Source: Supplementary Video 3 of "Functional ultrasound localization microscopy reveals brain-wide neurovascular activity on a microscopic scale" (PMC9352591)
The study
The authors inject gas microbubbles into the blood of anaesthetised adult rats and image a slice of the brain with very fast ultrasound. Microbubbles are then located and tracked to map blood flow, at rest and during whisker or visual stimulation.

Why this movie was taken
It shows the input data before bubbles are located and tracked. Sonovue microbubbles are normally infused continuously into the jugular vein, and the probe sits over a window in the skull. A filter (singular value decomposition) is applied to remove tissue signal, and images are interpolated. Single panel in grey scale: brightness is the remaining ultrasound signal, meant to come from microbubbles, from -30 dB (black) to 0 dB (white). Axes: width about -7 to 7 mm; the vertical axis, 0 to 9, is presumably depth in mm, with the probe side at the top. The printed clock runs from 0 to 5 s; acquisition was 1,000 frames per second. Which animal, and whether a stimulus was on, is not stated.

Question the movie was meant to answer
What does the filtered microbubble signal look like across the brain slice, and how does it change over time?

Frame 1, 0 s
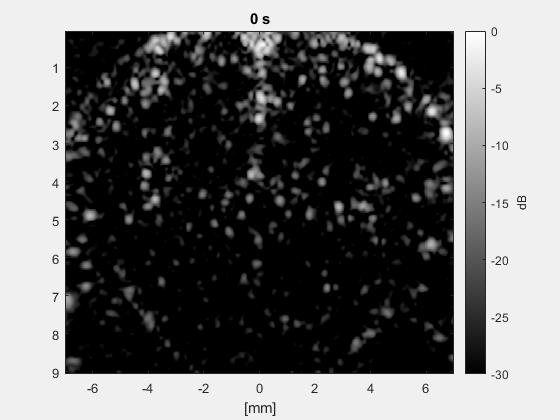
The rat's cerebral circulation already carries microbubbles throughout this slice, probably coronal given the paired hemispheres, so the contrast agent is well distributed before the clock starts. Sonovue bubbles, a few micrometres across, stay inside vessels and travel with the blood much as red cells do. In the rodent brain, pial arteries on the surface feed penetrating arterioles, which supply capillaries; venules drain back to surface veins and sinuses or to deep veins. Active neurons and astrocytes can dilate local arterioles, and this flow response is what the wider study probes by tracking bubbles, although no stimulus is stated here.

Signal is densest along the curved brain surface, fitting the pial network, and at the dorsal midline, probably the superior sagittal sinus, with a chain below it suggesting vessels between the hemispheres. Scattered spots in cortex and deeper tissue are likely single bubbles or small unresolved groups; their size reflects ultrasound resolution, not vessel calibre. Dark gaps need not lack perfusion, since bubbles are sparse, the filter can suppress very slow capillary flow, and the weaker signal at depth may partly reflect attenuation. One frame cannot give flow direction or speed, or separate arteries from veins.

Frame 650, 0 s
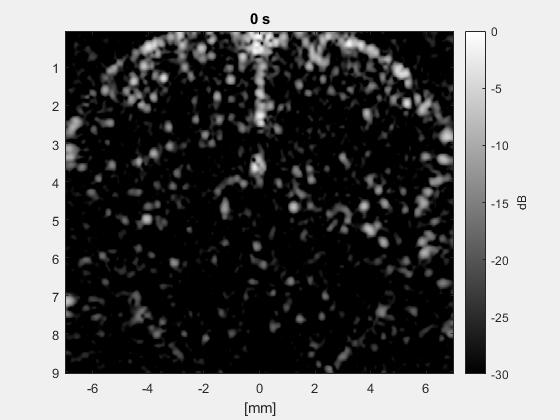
Blood keeps carrying bubbles through the slice, replacing those in small vessels while larger channels stay filled. With the clock still at 0 s, most isolated spots in cortex and deeper tissue have a new arrangement, whereas signal persists along the pial surface, the dorsal midline and the column between the hemispheres. This contrast probably reflects bubble traffic: large vessels nearly always contain several bubbles, while a small one holds a bubble only occasionally.

A second midline cluster, about 3.6 mm deep, is now compact and bright, separated from the column above by a gap that could be the corpus callosum. It may be a deep vein near the third ventricle, though an artery is not excluded. Short curved streaks beside and below it suggest bubbles following bent vessels around hippocampus or thalamus. Faint, roughly mirrored oblique chains recur near the base, supporting real vessels there.

Overall brightness varies because each frame appears scaled to its own strongest echo, so it does not show a perfusion change. Successive frames do give direction in some channels. Bubbles climb the interhemispheric column toward the sagittal sinus. In the thalamus of the hemisphere that the study's companion flow movie labels right, bubbles rise about 1.7 mm from the midline but descend about 1.3 mm from it.

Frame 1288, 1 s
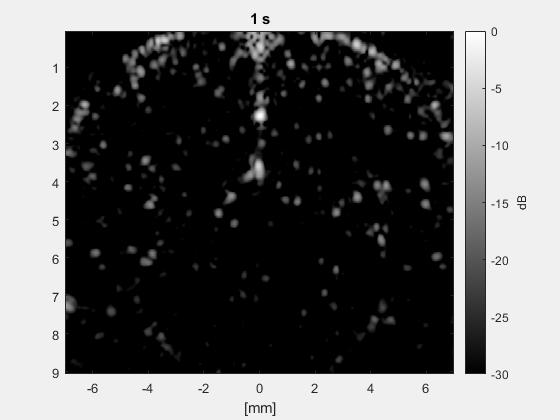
Blood continues to turn over the bubbles in small vessels: almost no isolated spot keeps its place across this interval, while the pial surface, sagittal midline and two deeper midline clusters persist. Over hundredths of a second, however, single bubbles can be followed. In the medial cortex of one hemisphere a bubble rose about 1.4 mm toward the surface and midline in 0.18 s, near 8 mm/s. In rat cortex, blood flowing up toward the surface belongs to ascending venules and blood flowing down to penetrating arterioles (PMC9039668), so this was probably venous drainage.

The column between the hemispheres has a very bright bead about 2.2 mm deep, where strong signal keeps returning, just above the likely corpus callosum. Bubbles in the column move upward toward the sagittal sinus, as in a draining vein; an ascending branch of the azygos pericallosal artery is not excluded. The deeper cluster now has an oblique limb, with spots beyond it roughly where a curved streak lay earlier, suggesting a vessel joining it.

Fewer bubbles are visible, especially at depth, but coverage rises and falls too quickly to imply falling perfusion; scaling to the brightest echo hides weak ones.

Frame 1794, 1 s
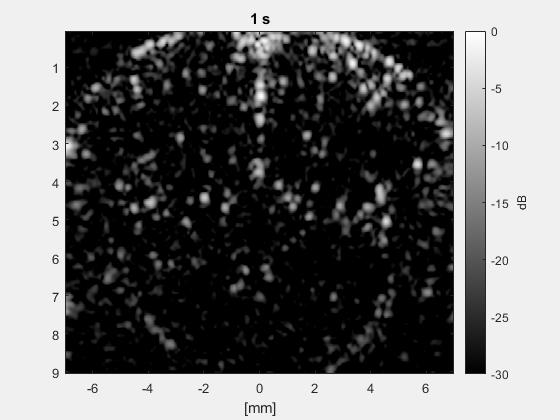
Circulation keeps renewing the bubbles in small vessels while repeatedly marking the larger routes. Isolated spots in cortex and deep tissue are rearranged again, but the pial surface, sagittal midline and deeper midline cluster stay filled. The strongest echo between the hemispheres ends about 1.7 mm deep, yet on average the column stays brightest near 2.0–2.4 mm. The moving echo is therefore probably a bubble group passing up a continuous channel whose lower end is wider, bent or crossed by another vessel.

Bubbles line up again along the paired oblique paths near the base, which converge toward the midline as they deepen. They probably follow vessels along or near the ventral brain surface. In the right lateral cortex, a short chain slants between the surface and the deeper layers, and bubbles there climbed toward the surface; one covered about 1.4 mm in 0.26 s, near 5.5 mm/s. Flow toward the surface makes an ascending venule much likelier than a penetrating arteriole.

Many more weak echoes appear, including at depth, without the dominant bead. This supports display scaling, although some of the fine speckle may be noise, and gives no evidence of increased perfusion.

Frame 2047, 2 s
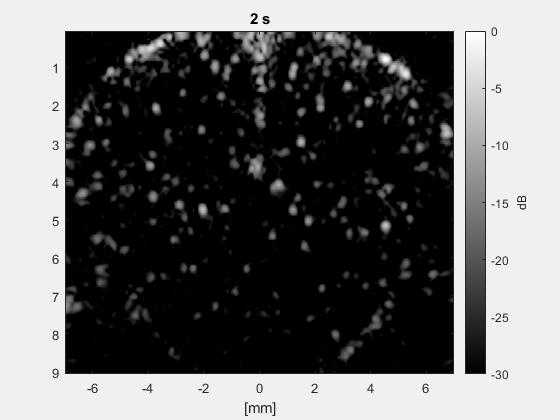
Single bubbles pass quickly through small vessels while the same routes keep refilling. Over about a quarter of a second most cortical and deep spots have a new arrangement; the pattern already loses half its similarity within a few hundredths of a second. In one cortex a bubble descended from about 0.7 to 2.0 mm at near 6 mm/s, as in a penetrating arteriole, while in the other a bubble rose toward the surface at a similar speed, as in a venule. A few deeper sites are occupied again, such as one about 5 mm deep in lateral tissue and another just beside the deeper midline cluster. Successive bubbles probably follow one vessel there, though a slow bubble cannot be excluded.

Before fading at the end, the interhemispheric column repeatedly brightened at its lower tip, near 2.2–2.4 mm. A larger or bent vessel probably lies at that end of the column, with bubbles moving up from it. The deeper cluster stays filled, and bubbles still mark the ventral oblique paths, now mainly on one side. Weak speckle has fallen away within this short time, again favouring noise or scaling over changing perfusion.

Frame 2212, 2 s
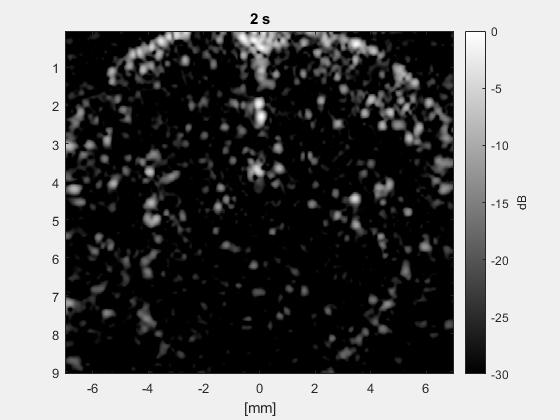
Bubbles travelling one after another mark several deep vessels that do not stay filled. About 4 mm lateral to the midline and 3.5–6.5 mm deep, bubbles line up in a steep broken chain in one hemisphere, and shorter rows appeared at roughly the mirrored place in the other. One site in that chain, near 4.5 mm, stayed occupied throughout, so several vessels crossing the slice are at least as likely as one long vessel.

The interhemispheric vessel near 2.0–2.4 mm refilled repeatedly within less than 0.2 s, ending as two bright beads, while bubbles continued upward. Beside the deeper midline cluster, a site about 4 mm deep stayed occupied except for about a hundredth of a second, and signal came and went slightly above it, as neighbouring or joined vessels would show.

One ventral oblique path briefly filled as a thin, nearly continuous line, and bubbles there moved downward and toward the midline. In the medial cortex, a bubble climbed to the surface at about 11 mm/s, probably in a venule. Weak speckle rose and fell within tens of milliseconds, much faster than arterioles dilate, so it is not evidence of neurovascular regulation.

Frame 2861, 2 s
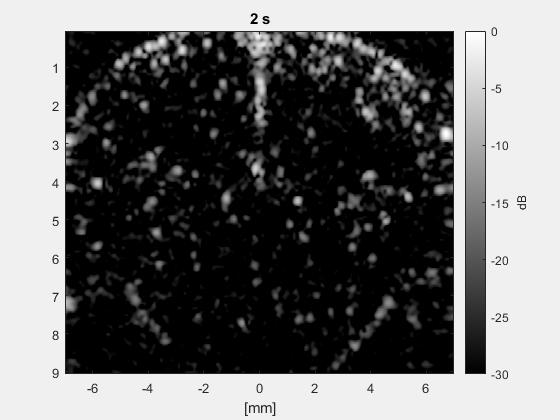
Closely spaced bubbles now fill two sets of larger vessels along much of their length. Over roughly 0.65 s, one ventral oblique path kept reappearing as a thin line, and its partner in the other hemisphere is now marked too, though more patchily. In the clearer, right path, bubbles drifted downward and toward the midline at several mm/s. Arteries entering from the brain base would be expected to carry blood upward, so a draining basal vein is likelier, but a descending artery remains possible.

Between the hemispheres, bubbles kept reaching the same lower limit near 2.5 mm and moved up from it toward the sagittal sinus; the column is now almost continuous. The brighter beads at 2.0–2.4 mm came and went within it.

About 4–4.5 mm lateral in the right hemisphere, bubbles repeatedly marked a short slanted route near 4 mm deep, climbing upward and toward the midline at roughly 6 mm/s, so it is one deep vessel. In the opposite hemisphere, only the upper part of the steep chain kept refilling; its lower part did not, which argues against one long vessel. Isolated spots elsewhere continued to turn over.

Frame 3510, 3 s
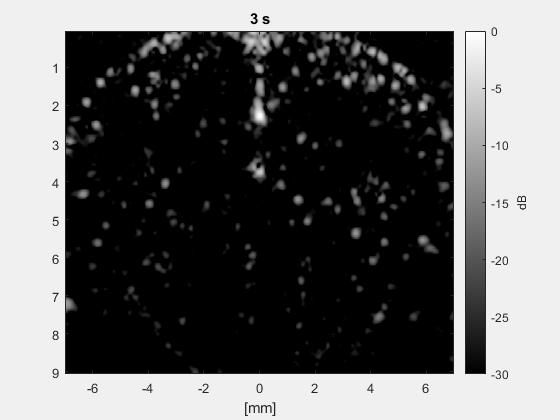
Blood flow continues without a visible change in state, and repeated bubble passages now show regional differences in vascular supply. Below the lateral cortex of both hemispheres, a band about 2.3–3.5 mm deep holds few bubbles throughout, although single echoes briefly enter it; over this interval roughly 5% of its area on the right and under 1% on the other side was bright, against 14–18% in the cortex above. It probably includes corpus callosum and external capsule: in mouse, the corpus callosum has about 30% lower microvascular density than cortex (PMC8217891). Capillary flow too slow to survive the filter could contribute.

The interhemispheric column brightens again and again at 2.0–2.4 mm, strengthening the case for a larger vessel or bend at its lower end. The deeper midline cluster dimmed, then stretched vertically before becoming compact again, as bubbles in a vessel running partly within the slice could do.

A site 1.4 mm lateral and 4.5 mm deep emptied and refilled as bubbles descended one after another at about 6 mm/s. Bubbles in both ventral paths moved toward the base and midline; one lost its continuous line while its partner showed a faint chain reaching farther medially, so fewer bubbles or weaker display could explain the fading.

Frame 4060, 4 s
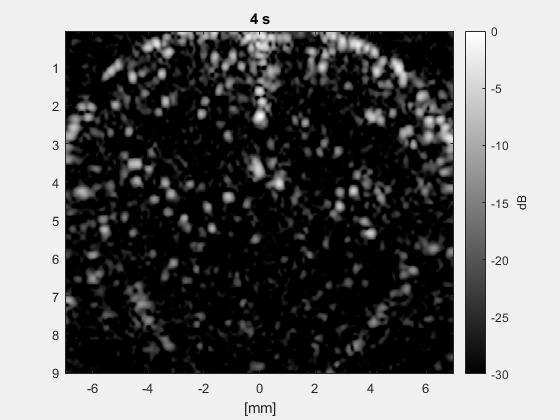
Flow stays steady across the slice, and bubbles refill both ventral vessels, so the earlier fading on one side was a gap in bubble traffic or display, not a flow stop. Each path appeared repeatedly as a thin line or chain within about half a second; both now look patchy.

In the right hemisphere, bubbles formed chains about 4 mm lateral that, taken together, reached from roughly 3.6 to beyond 5 mm deep. They are not one vessel: above about 4.8 mm bubbles climbed upward and toward the midline at 5–7 mm/s, while just below it, near 4.5 mm lateral, they descended. In the cortex above, a short vertical row at 1.3–2.5 mm briefly marked what is probably a penetrating vessel, and about 2.2 mm from the midline a bubble rose toward the surface at about 4 mm/s, as in a venule. One site within the sparse subcortical band, 2.9 mm lateral and 3 mm deep, was occupied for much of the interval: probably a small vessel crossing the slice, though a slow bubble is possible.

The echo beside the deeper midline cluster returned brighter, supporting a neighbouring or joining vessel. Fine speckle rose nearly everywhere, again suggesting noise or scaling, not increased perfusion.

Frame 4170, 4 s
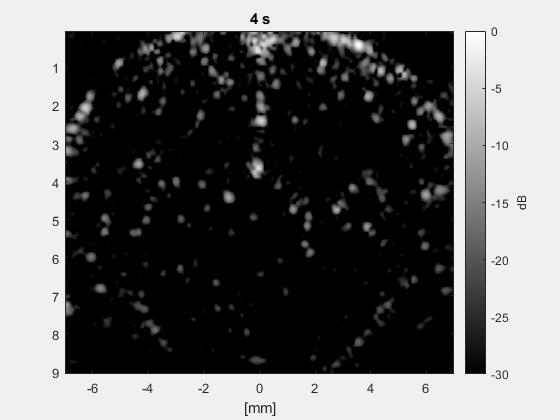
Bubbles now outline deep vessels probably within the thalamus: about 1.7 mm lateral to the midline in the right hemisphere, a steep row extends from roughly 4.7 to 5.9 mm deep. It assembled and kept reappearing within about a tenth of a second, but it is not one stream. Below about 5.2 mm bubbles descended at several mm/s, while above that level they moved, less clearly, upward. Two vessels meeting end to end, or one entering the slice there and dividing, would explain this. In the thalamus direction alone does not separate arteries from veins.

Above it, the sparse band stands out as bubbles remain in the cortex and deeper tissue but few lie between, on both sides, consistent with poorly vascularised white matter. The deeper midline cluster brightened and then dimmed without emptying, while its neighbour faded, so bubble number there varies. At the ventral midline, an echo near 8.7 mm persists at one place, perhaps a slow bubble in a basal vessel crossing the slice, although residual tissue signal is possible.

Fine speckle fell almost everywhere while both ventral paths remained traceable, which again argues against a fall in perfusion.

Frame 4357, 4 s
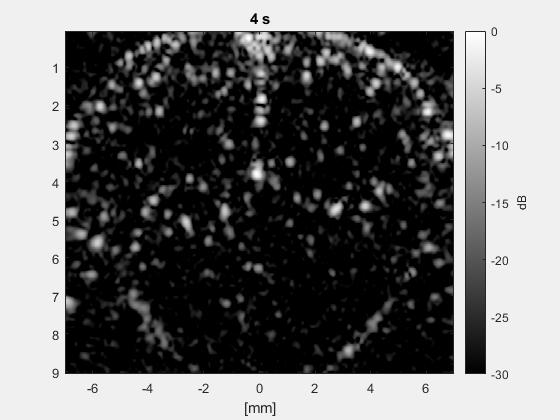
Blood flow through the slice continues unchanged, and both ventral vessels now carry enough closely spaced bubbles to show as lines at once, about 7–8.5 mm deep. Their near-mirror courses make a matched pair of basal vessels more convincing, and one bubble on the right moved 0.8 mm downward and medially at about 10 mm/s.

The presumed thalamic row thinned to a few weak echoes. In its upper part one slow bubble probably crept upward at about 3 mm/s, from near 5.1 to 4.7 mm. On the opposite side, a short steep row about 1–1.3 mm lateral carried bubbles downward, one at about 11 mm/s. It is therefore not the counterpart of that upward vessel; it matches a descending one at the mirrored place, while an ascending vessel lies about 2.6 mm lateral on its own side. Lateral to the right row, a site 2.8 mm from the midline and 4.7 mm deep stayed occupied as successive bubbles passed upward and outward.

A few bubbles entered the sparse band, so it is thinly supplied rather than avascular. The ventral midline echo at 8.7 mm, steady for more than 0.1 s, vanished abruptly, which fits a slow bubble leaving the slice better than residual tissue signal.

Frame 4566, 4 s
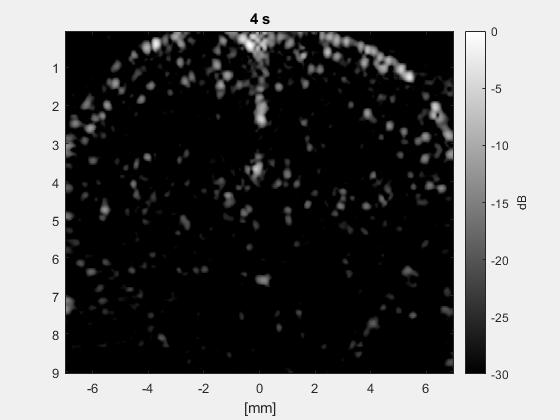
Blood flow continues without a visible change in state. The presumed thalamic vessel, which had thinned to a few weak echoes, refilled about 1.7 mm lateral and 4.6–5.5 mm deep, then faded. At least two bubbles rose through its upper part at about 8 mm/s within 0.15 s, while another left the same level downward at about 5 mm/s. Opposed streams therefore separate near 5.2 mm, which means two vessels or a division there. The slanted route 4–4.5 mm lateral also filled repeatedly before weakening, with bubbles moving upward.

The deeper midline cluster broke into a patchy ring and became compact again within tens of milliseconds, probably because echoes from several crowded bubbles interfere as they shift. A new midline echo near 6.5 mm lasted for the final tens of milliseconds, creeping upward and toward the midline at about 2–3 mm/s, as one slow bubble in a small vessel near the third ventricle could do.

Along one lateral cortical surface, a gap of about 1 mm opened in the pial chain only in the last hundredths of a second while both sides stayed filled, fitting uneven bubble spacing. Ventral paths faded with deep echoes generally, so display scaling or bubble number is likelier than falling perfusion.

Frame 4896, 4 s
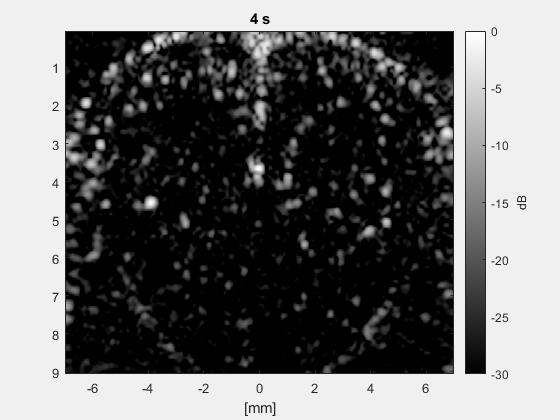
Bubbles keep moving through an otherwise steady circulation, and a slow one can be followed beside the ventral midline. The echo near 6.5 mm shifted steadily upward and across the midline to about 6.1–6.2 mm over roughly 0.13 s, then faded. Its small, even steps make a single bubble, moving at about 4 mm/s, likelier than successive bubbles in neighbouring vessels. Upward motion alone does not distinguish artery from vein at this depth.

Along the slanted route 4–4.5 mm lateral, bubbles climbed at about 5 mm/s. Just below it, between about 4.7 and 5.2 mm, one descended at 2 mm/s, so the steep row that briefly reached 6 mm joins separate vessels rather than one long one. Bubbles also kept returning about 1 mm beside the deeper midline cluster, near 4 mm deep, probably in a neighbouring or joining vessel.

Both ventral vessels filled as lines again before becoming patchy, so their fading was temporary; in one, a bubble could be followed for 1.5 mm down toward the midline at about 8 mm/s. In the opposite hemisphere, a site 4.5 mm deep that was occupied for most of the interval became very bright at the end, as when several bubbles crowd in one vessel.

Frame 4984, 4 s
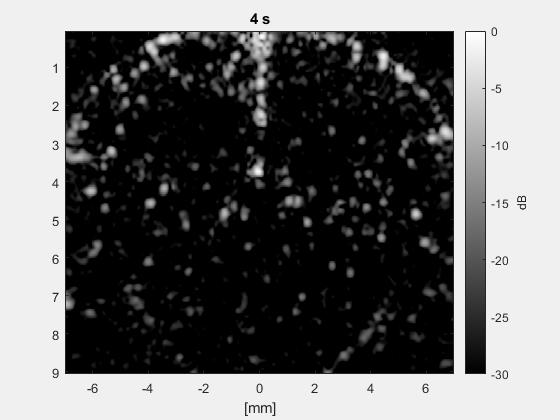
Flow continues without a change in state, and the slow traffic in deep vessels is becoming easier to separate from rapid turnover. Beside the deeper midline cluster, bubbles several times formed a broken curve from about 1.7 mm lateral and 2.4 mm deep to 1.2 mm lateral and 4.5 mm deep, perhaps a vessel bordering the hippocampus. Its lower end stayed marked while the upper part emptied.

Below the slanted route, about 4.5 mm lateral, one echo descended from about 5.0 to 5.4 mm within roughly 0.09 s, or 4–5 mm/s. It was sometimes paired with a second, so successive bubbles contribute, but its direction is opposite to the upward flow in the slanted route just above, which makes this a separate vessel. The site 2.8 mm lateral and 4.7 mm deep stayed occupied throughout although it dimmed; bubbles moved through it upward and outward at about 4–5 mm/s, so it is a vessel carrying a succession, not one lingering bubble.

The very bright opposite echo dimmed within tens of milliseconds, yet a weaker one marks the same site at the end, favouring a real vessel. One ventral path persisted while its partner faded, as before.

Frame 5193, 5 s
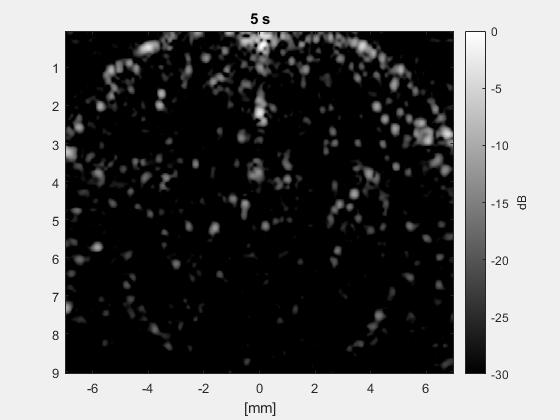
Circulation stays steady as the clock passes 5 s, and bubbles now outline a broader deep vascular pattern. The site 2.8 mm lateral and 4.7 mm deep lengthened into a slanted streak along which bubbles moved upward and outward at about 6 mm/s, then became part of a chain running from about 4 mm lateral and 3.7 mm deep toward the midline. In the slanted route beside it bubbles moved upward at about 8 mm/s. The two streams run dorsally toward each other and may join, as tributaries of a draining vein would, although this is a guess.

Beside the deeper midline cluster, bubbles again formed a steep row about 1 mm lateral, supporting a neighbouring vessel. The cluster itself split, became compact and then dimmed, as shifting, crowded bubbles could do. In the opposite cortex, a bubble descended from about 1.1 to 1.7 mm in 0.11 s, near 5 mm/s, then almost stopped, while another stayed near 1.9 mm just below. Inward flow that slows in this way fits a penetrating arteriole feeding its finest branches.

Both ventral vessels end as broken, near-mirror arcs reaching up to about 6.7 mm. Speckle rose and fell without emptying these routes, so perfusion need not have changed.

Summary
Blood carries the microbubbles through the rat brain's vessels, so each echo marks a place where one bubble, or a few, lies at that moment. From 0 to 5 s the circulation looked steady. Large routes stayed filled or refilled often: the pial surface, the dorsal midline (probably the sagittal sinus), the interhemispheric column down to about 2.5 mm and a deeper midline cluster near 3.6 mm. In cortex and deep tissue the pattern of spots lost half its similarity within a few hundredths of a second, yet many single bubbles could be followed for 0.1–0.3 s, typically at 3–8 mm/s. They show directed flow: up the interhemispheric column toward the sinus, down and medially in the paired ventral vessels, and both up and down in neighbouring cortical and thalamic vessels. The same deep vessels kept their direction through the movie, and the directions agree with the flow map of a matching slice in the study's companion movie. Fine speckle rose and fell without emptying the main routes, so I see no evidence of a perfusion change.

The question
The filtered signal is a field of separate spots, dense along the pial surface and midline, sparser and weaker with depth, and merging into lines or clusters where bubbles crowd. Averaged over 5 s, the spots add up to a vascular map. Between the 0, 2, 3, 4 and 5 s frames the isolated spots rearrange while the surface, midline and ventral routes recur. Spots cannot be matched across such long gaps, but over successive frames slower bubbles can be, giving direction and approximate speed; fast flow in the crowded midline column is measured only roughly. In cortex, upward flow marks venules and downward flow arterioles (PMC9039668); at depth, artery or vein identity stays open. Each frame appears scaled to its own strongest echo, some weak speckle may be noise, and no stimulus response can be judged.

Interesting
First, a band about 2.3–3.5 mm deep below the lateral cortex of both hemispheres holds few bubbles: about 2–4% of its area is bright, against 15–18% in the cortex above. It probably includes white matter, whose microvascular density is lower in mouse corpus callosum (PMC8217891), though the filter may remove slow capillary flow. I am fairly sure of the band, moderately of its cause; registering a long bubble map to histology, and varying the filter threshold, would test it.

Second, opposed streams run side by side in the presumed thalamus. On the right, bubbles rise about 1.7 mm lateral above 5.2 mm but descend below that level and at 1.3 mm lateral; the other side also has a descending vessel near 1.2 mm and an ascending one near 2.6 mm. I am confident of the directions, not of which are arteries. Pulsatility of speed timed to an ECG, and adjacent slices, would test this.

Third, the interhemispheric column is constantly brightest at 2.0–2.4 mm, and the ventral pair often fill unequally. A wider or bent vessel could explain the first and random bubble spacing the second. Upward flow to the sinus favours a vein for the column, and flow toward the base favours basal veins ventrally, both only moderately; longer tracking in adjacent slices would decide.

